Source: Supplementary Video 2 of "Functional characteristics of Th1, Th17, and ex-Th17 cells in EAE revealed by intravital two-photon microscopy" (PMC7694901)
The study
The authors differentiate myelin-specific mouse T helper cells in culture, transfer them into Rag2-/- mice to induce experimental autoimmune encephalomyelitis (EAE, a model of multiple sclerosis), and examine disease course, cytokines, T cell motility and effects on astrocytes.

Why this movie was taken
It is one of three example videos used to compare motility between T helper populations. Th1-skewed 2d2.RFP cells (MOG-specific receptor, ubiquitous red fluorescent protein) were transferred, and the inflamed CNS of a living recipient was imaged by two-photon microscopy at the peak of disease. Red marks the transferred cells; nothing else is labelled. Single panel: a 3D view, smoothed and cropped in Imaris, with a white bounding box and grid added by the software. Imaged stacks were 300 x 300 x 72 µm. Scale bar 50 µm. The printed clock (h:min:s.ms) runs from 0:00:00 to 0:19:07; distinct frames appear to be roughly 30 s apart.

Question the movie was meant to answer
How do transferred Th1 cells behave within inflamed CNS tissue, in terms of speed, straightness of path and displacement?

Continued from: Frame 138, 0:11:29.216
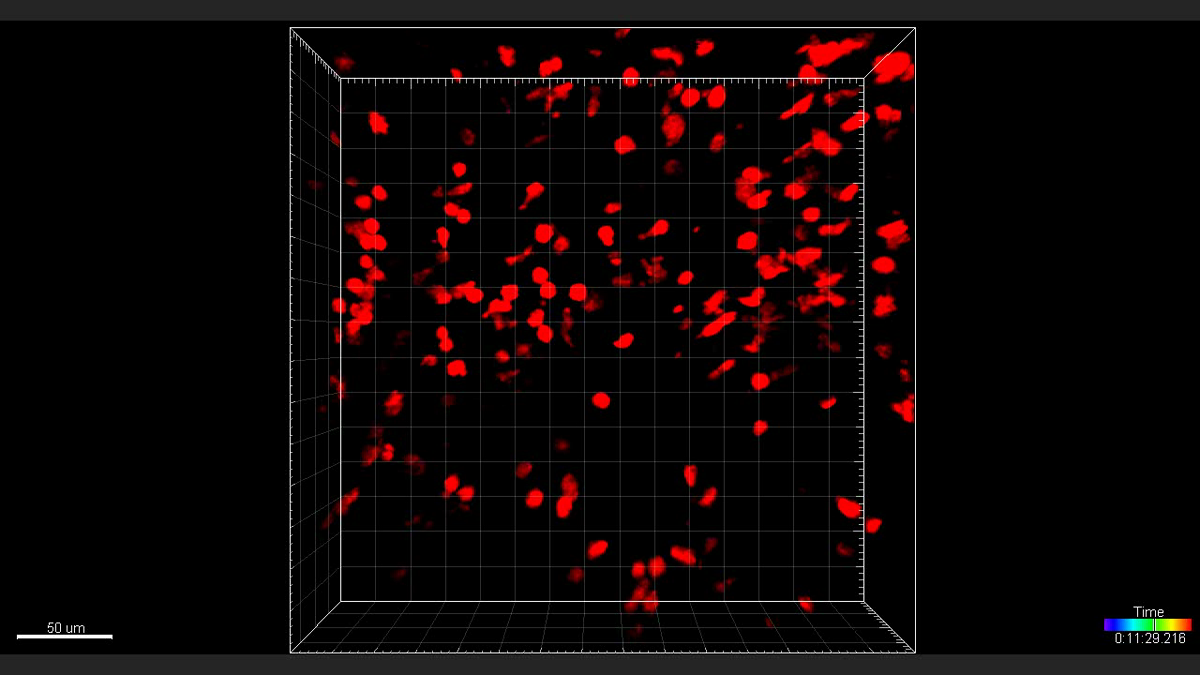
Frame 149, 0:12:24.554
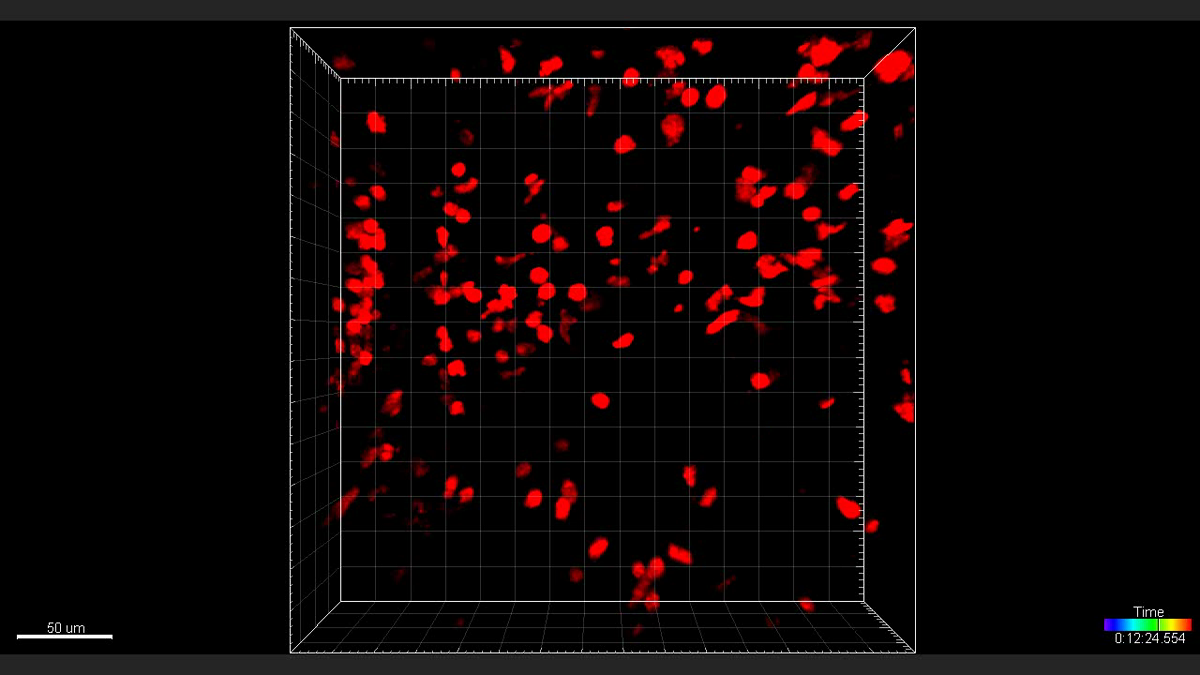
Th1 crawlers keep alternating between choosing and losing a direction, while the arrested majority stays put. The faint branched cell right of the central group draws in most of its projections and gathers about 5 µm toward the upper right. Moving again as its branches shrink supports the idea that competing protrusions had stalled it, though dimming or a depth change could also hide branches.

Its polarised neighbour stretches forward by about 5 µm with its rear nearly in place and loses its rounded front, consistent with protrusion leading before rear contraction. The upper left-centre cell loses its simple body-and-tail form and becomes forked, perhaps probing more than one route, while its bulk edges about 4 µm upward. The two shuttling cells on the right each drift about 3 µm further up and right, close to the end of their range.

Central round cells remain fixed beyond twelve minutes. The surplus right-hand bodies vanish as offset repeats reappear on the left, again favouring tissue movement during scanning over recruitment or departure.

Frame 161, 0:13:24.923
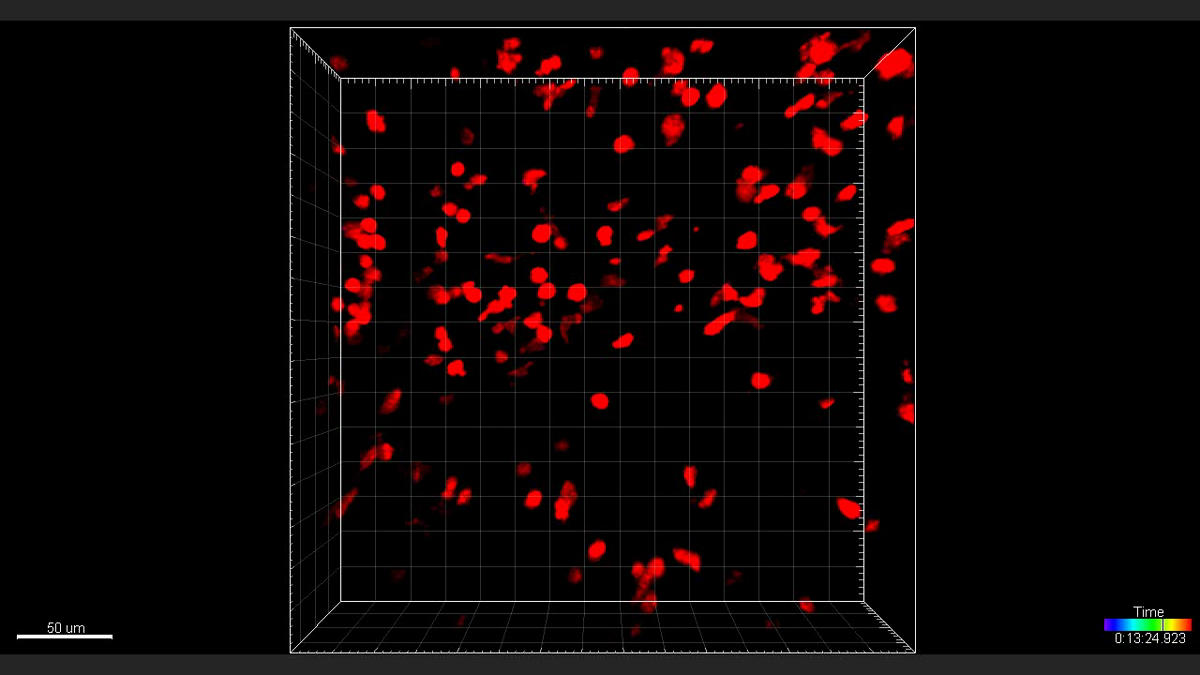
Th1 crawlers continue to make short, branching moves around the fixed central cells, which now pass thirteen minutes without leaving their neighbours. The faint, formerly branched cell gains about 5 µm up and to the right and narrows further, supporting the idea that it regained a direction as side protrusions shrank. The forked upper left-centre cell gathers into a compact, bent body about 4 µm further up, as expected if one competing protrusion was withdrawn.

The stretched cell right of centre barely moves, shifting about 2 µm down and left with no change in size. The faint material against its upper-right end belongs to a separate dim cell, which has crept toward it by some 15 µm over the last few minutes. A small compact cell farther up extends a process, perhaps beginning to polarise. Because the volume visibly updates only once here, these are net displacements, not reliable speeds.

The polarised neighbour now appears as a compact body and a separate faint piece. A thin neck could join them, but two overlapping cells are equally possible, so its earlier "stretching" is uncertain. Offset bodies vanish on the left, again unlikely to be departures.

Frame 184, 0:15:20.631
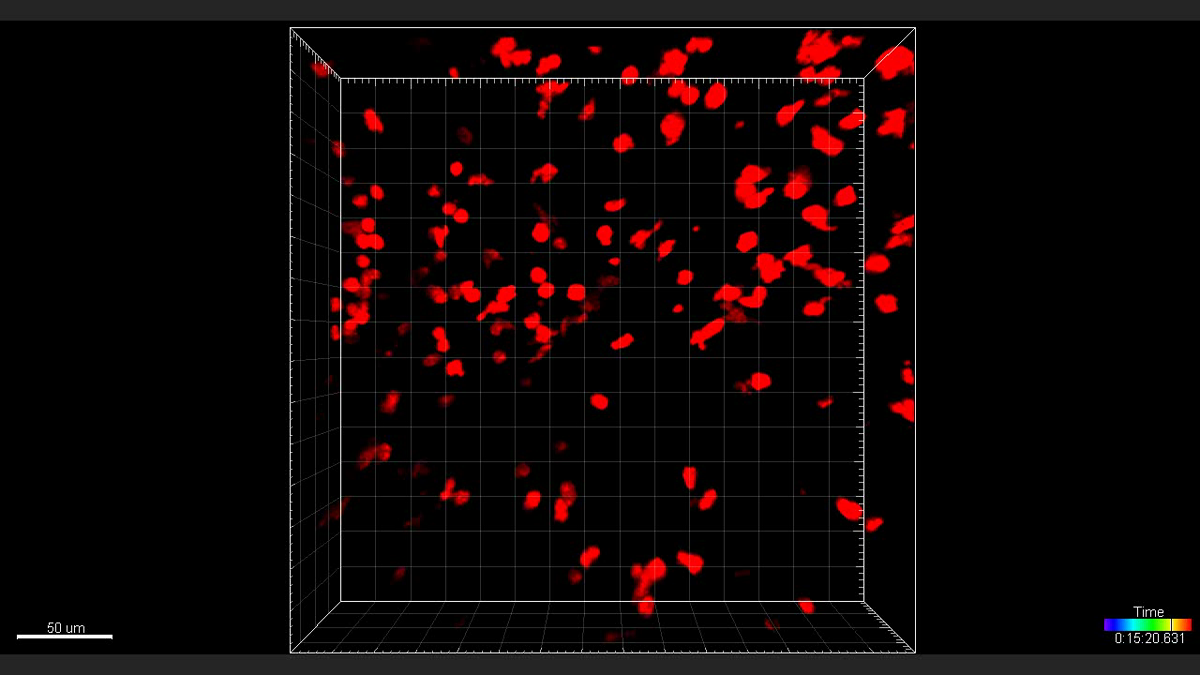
Th1 crawlers keep advancing while the central round cells stay fixed beyond fifteen minutes. A faint, thin cell just below that group moves roughly 15–18 µm up and to the right in two minutes, averaging about 8–9 µm/min, within the usual range for amoeboid crawling. Its steady heading makes it one of the straightest movers. The faint, formerly branched crawler gains only a few micrometres and then stops while compact, so branching is not the only way it stalls.

The upper-right cell and the stretched cell right of centre each slide about 7–8 µm down and left, the same axis, direction and timing as their earlier strokes. This third swing makes a to-and-fro motion of tissue at their depth more likely than two persistent crawlers, and it adds path without displacement. The stretched cell also shows a small side process near its lower-left end, perhaps probing.

The upper left-centre cell becomes irregular and gains about 6 µm up and right. The compact body and its faint piece are now joined by continuous signal, favouring one cell, though overlap remains possible. A faint body beside a round lower-right cell may be another process or a deeper neighbour.

Many right-hand cells brighten and broaden together without moving, which fits a change in imaging sensitivity better than simultaneous activation or growth.

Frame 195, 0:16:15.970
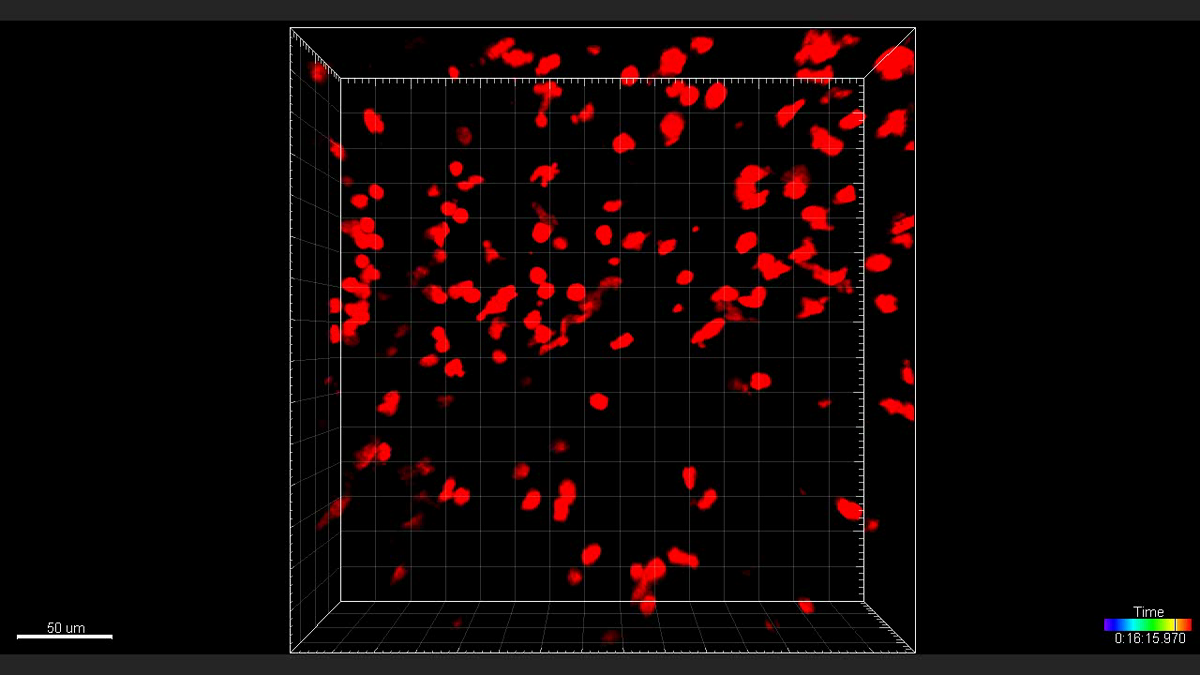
Th1 crawlers mostly reshape over this interval, while the central round cells keep their neighbours beyond sixteen minutes. An elongated cell right of the central group gathers into a compact body, drawing in its thin upper-right process and shifting about 5–6 µm down and left, as expected when myosin contraction pulls the rear toward the front. Its neighbour also loses its pointed end with almost no net travel. The stretched cell right of centre makes no clear progress and keeps only a small stub near its lower-left end, while the upper-right cell also holds still, so the pair pauses together. Near the bottom, an oval cell lengthens by a few micrometres, perhaps starting to polarise.

Below the central group, several faint, thin cells become more distinct and form an oblique file. The trailing cell gains about 4–5 µm up and right, continuing its crawl. A shared path, such as an unlabelled vessel or fibre tract, could align them, but those ahead have hardly moved and may overlap only in depth.

Left and central cells brighten in the same step, including dim stationary ones that roughly double and recover what had faded since the start. A change in imaging sensitivity explains this better than activation or arrival, and it also helps reveal the file.

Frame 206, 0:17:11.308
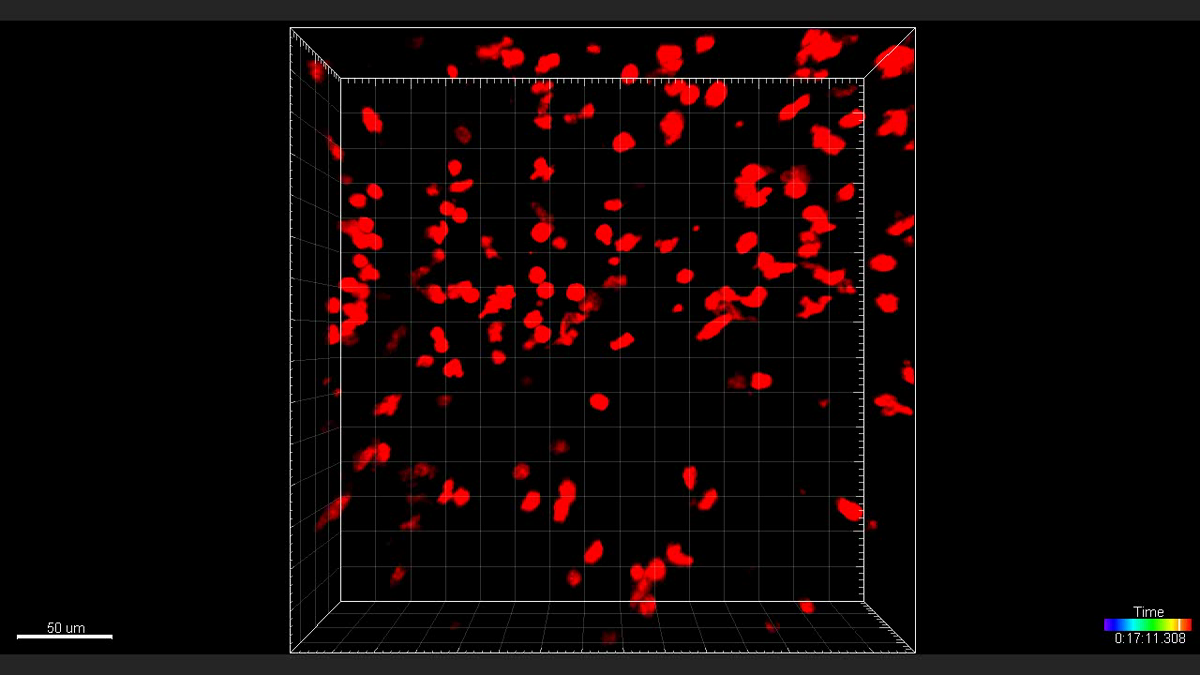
Th1 crawlers mostly rearrange their fronts and rears over this minute, gaining little ground, while the central round cells keep their neighbours beyond seventeen minutes. The faint, oblique file below that group breaks into separate bodies: its lowest thin cell gathers several micrometres up and to the right, continuing a nearly straight crawl, with little change in those ahead. That weakens the idea of a shared track and favours separate cells overlapping in depth.

The compact cell right of the group gains about 3 µm down and left, a point trailing at its rear, while its neighbour re-extends to the left, so its earlier rounding was a pause. The two shuttling cells on the right start back again: the upper-right cell moves about 3–4 µm and the stretched cell about 3–6 µm, both up and right. Turning in the same minute once more favours a shared carrier, such as tissue moving at their depth, over separate decisions by each cell. The stretched cell's stub disappears, which fits a failed probe.

The faint body beside the round lower-right cell is now more clearly separate, so it is more likely a deeper neighbour than a process.

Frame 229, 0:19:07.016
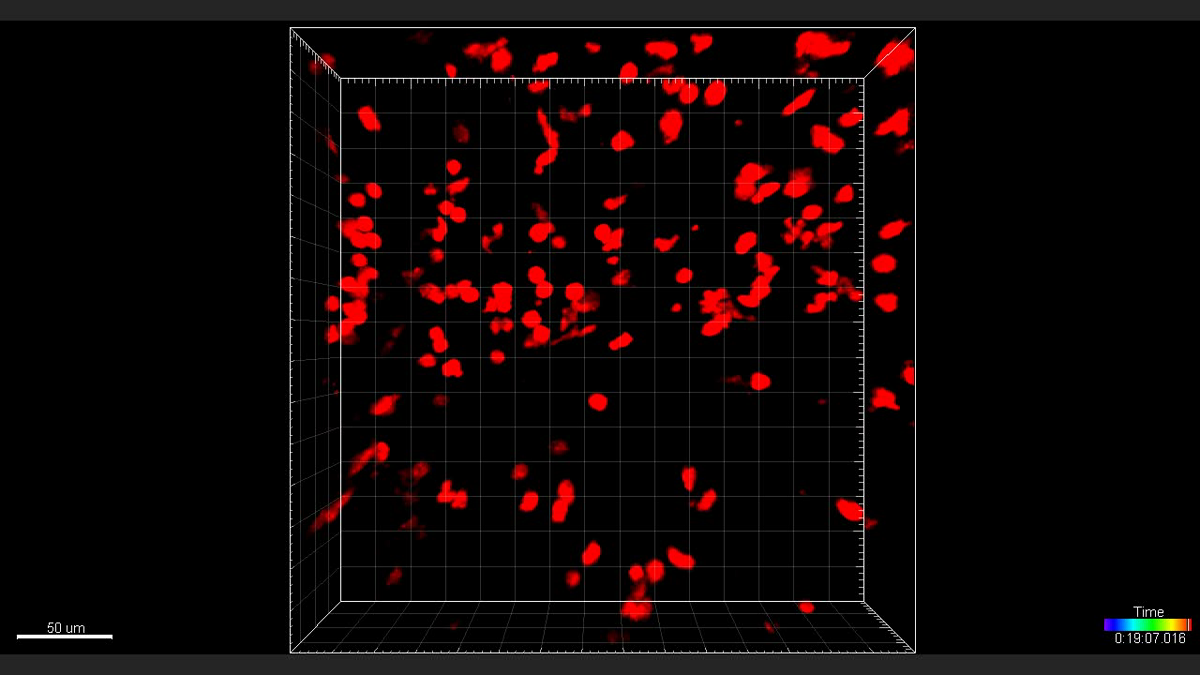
Th1 behaviour ends as it began to look by mid-movie: the central round cells have kept their neighbours for nineteen minutes while a minority crawls around them. Sustained antigen contact or adhesion could explain this, but without labelled partners it stays a hypothesis.

The compact crawler right of the central group moves about 8 µm further left, reaching a round neighbour by about 18:12 and staying against it in the last minute. Below that group, a thin cell stretches up and to the right, its tip gaining roughly 8–10 µm, probably by front protrusion. The upper left-centre crawler meets a cell coming down from above, and the two bodies, still separate at 18:12, end as one curved form about 30 µm long. They are touching or overlapping; fusion is not implied. This crawler has now covered about 44 µm net, the clearest sign that some Th1 cells here do travel.

On the right, one cell lengthens up to a neighbour whose side process retracts. Another looks ragged, but several cells there show comb-like horizontal edges, so line-by-line jitter may account for it better than probing. The two shuttling cells move a few micrometres up and right again. Crawling is therefore intermittent, sometimes directionally persistent, and yields little net displacement for most cells.

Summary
Th1 cells in this inflamed CNS behave as an arrested majority with a crawling minority. The 2d2 receptor recognises MOG; in EAE generally, antigen-presenting cells make such T cells stop and release cytokines, but neither partners nor signalling is visible here. From 0:00 to 19:07 most central round cells keep their neighbours. Their shared shift of about 4 µm looks like slow tissue drift.

A few cells truly travel. A dim cell slips past a round one and climbs at 7–10 µm/min from about 3:50 to 6:42, branches and stalls by 10:33, moves again, then stops after about 14:20. The upper left-centre cell detaches from a round cell, turns upward and covers about 44 µm by 18:12 before meeting another cell. A compact cell becomes a crawler by 10:33, and around 11:29 two movers show body-and-tail forms that fit myosin-driven rear retraction. A thin cell below the central group covers about 35 µm between 12:24 and 17:11.

Two elongated right-hand cells instead shuttle back and forth, nearly in step. Surplus bodies at the sides were mostly copies offset by 22–24 µm from tissue movement during scanning. The late brightening (15:20–16:15) affected stationary cells too, so population density and activity show no convincing trend.

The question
Largely answered for displacement, partly for speed and straightness. Among 84 bodies followed through most of the movie, median net displacement after removing drift is about 2.4 µm and 87% move less than 5 µm; fixed cells are easiest to follow, so this overstates arrest somewhat. Crawlers average about 3.5–4 µm/min over long tracks including pauses, and about 8 µm/min for the thin cell. Straightness among five hand-followed crawlers is roughly 0.8–0.97; these were chosen because they moved. The shuttling pair covers long paths with little net gain and should not be counted as directed crawling. Imaging updates only about once a minute and depth is projected, which limits all these values. In other work, Th1 cells in spinal meninges at peak averaged 4.9 µm/min with about 20% stationary (PMC6813462), so this field is unusually still. The companion ex-Th17 example looks similarly still and the IL-17-reporter Th17 example visibly more mobile, but single videos cannot rank the populations.

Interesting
First, round cells stay fixed while others crawl nearby, and some sit alone in sparse tissue, so crowding by other T cells is unlikely to explain every arrest. Antigen contact, adhesion or poor viability could. The arrest is clear; its cause is unknown. NFAT or calcium reporters, labelled antigen-presenting cells, MHC class II blockade and a death dye would separate these.

Second, the dim crawler stalls while branched (8:38–10:33) and resumes as branches shrink, yet later stops while compact. In neutrophil-like cells, branched-actin pseudopods accompany turning rather than drive locomotion (PMC5614560), so branching may mark a choice of route rather than set pause length. Confidence is low, from one cell. Faster imaging of an F-actin reporter, with Arp2/3 or myosin inhibition, would test this.

Third, two elongated cells over 100 µm apart slide up to about 10 µm along the same oblique axis and reverse almost together, three times, roughly every six to seven minutes, while neighbours in projection stay still. Breathing or vessel tone moving one depth layer, sampled once a minute, could produce this; so could reversals along a shared fibre or vessel, since meningeal Th1 cells elsewhere travel both ways along one axis (PMC6813462). The shared timing is fairly clear, the cause is not. Labelled vessels and faster imaging gated to breathing would decide.

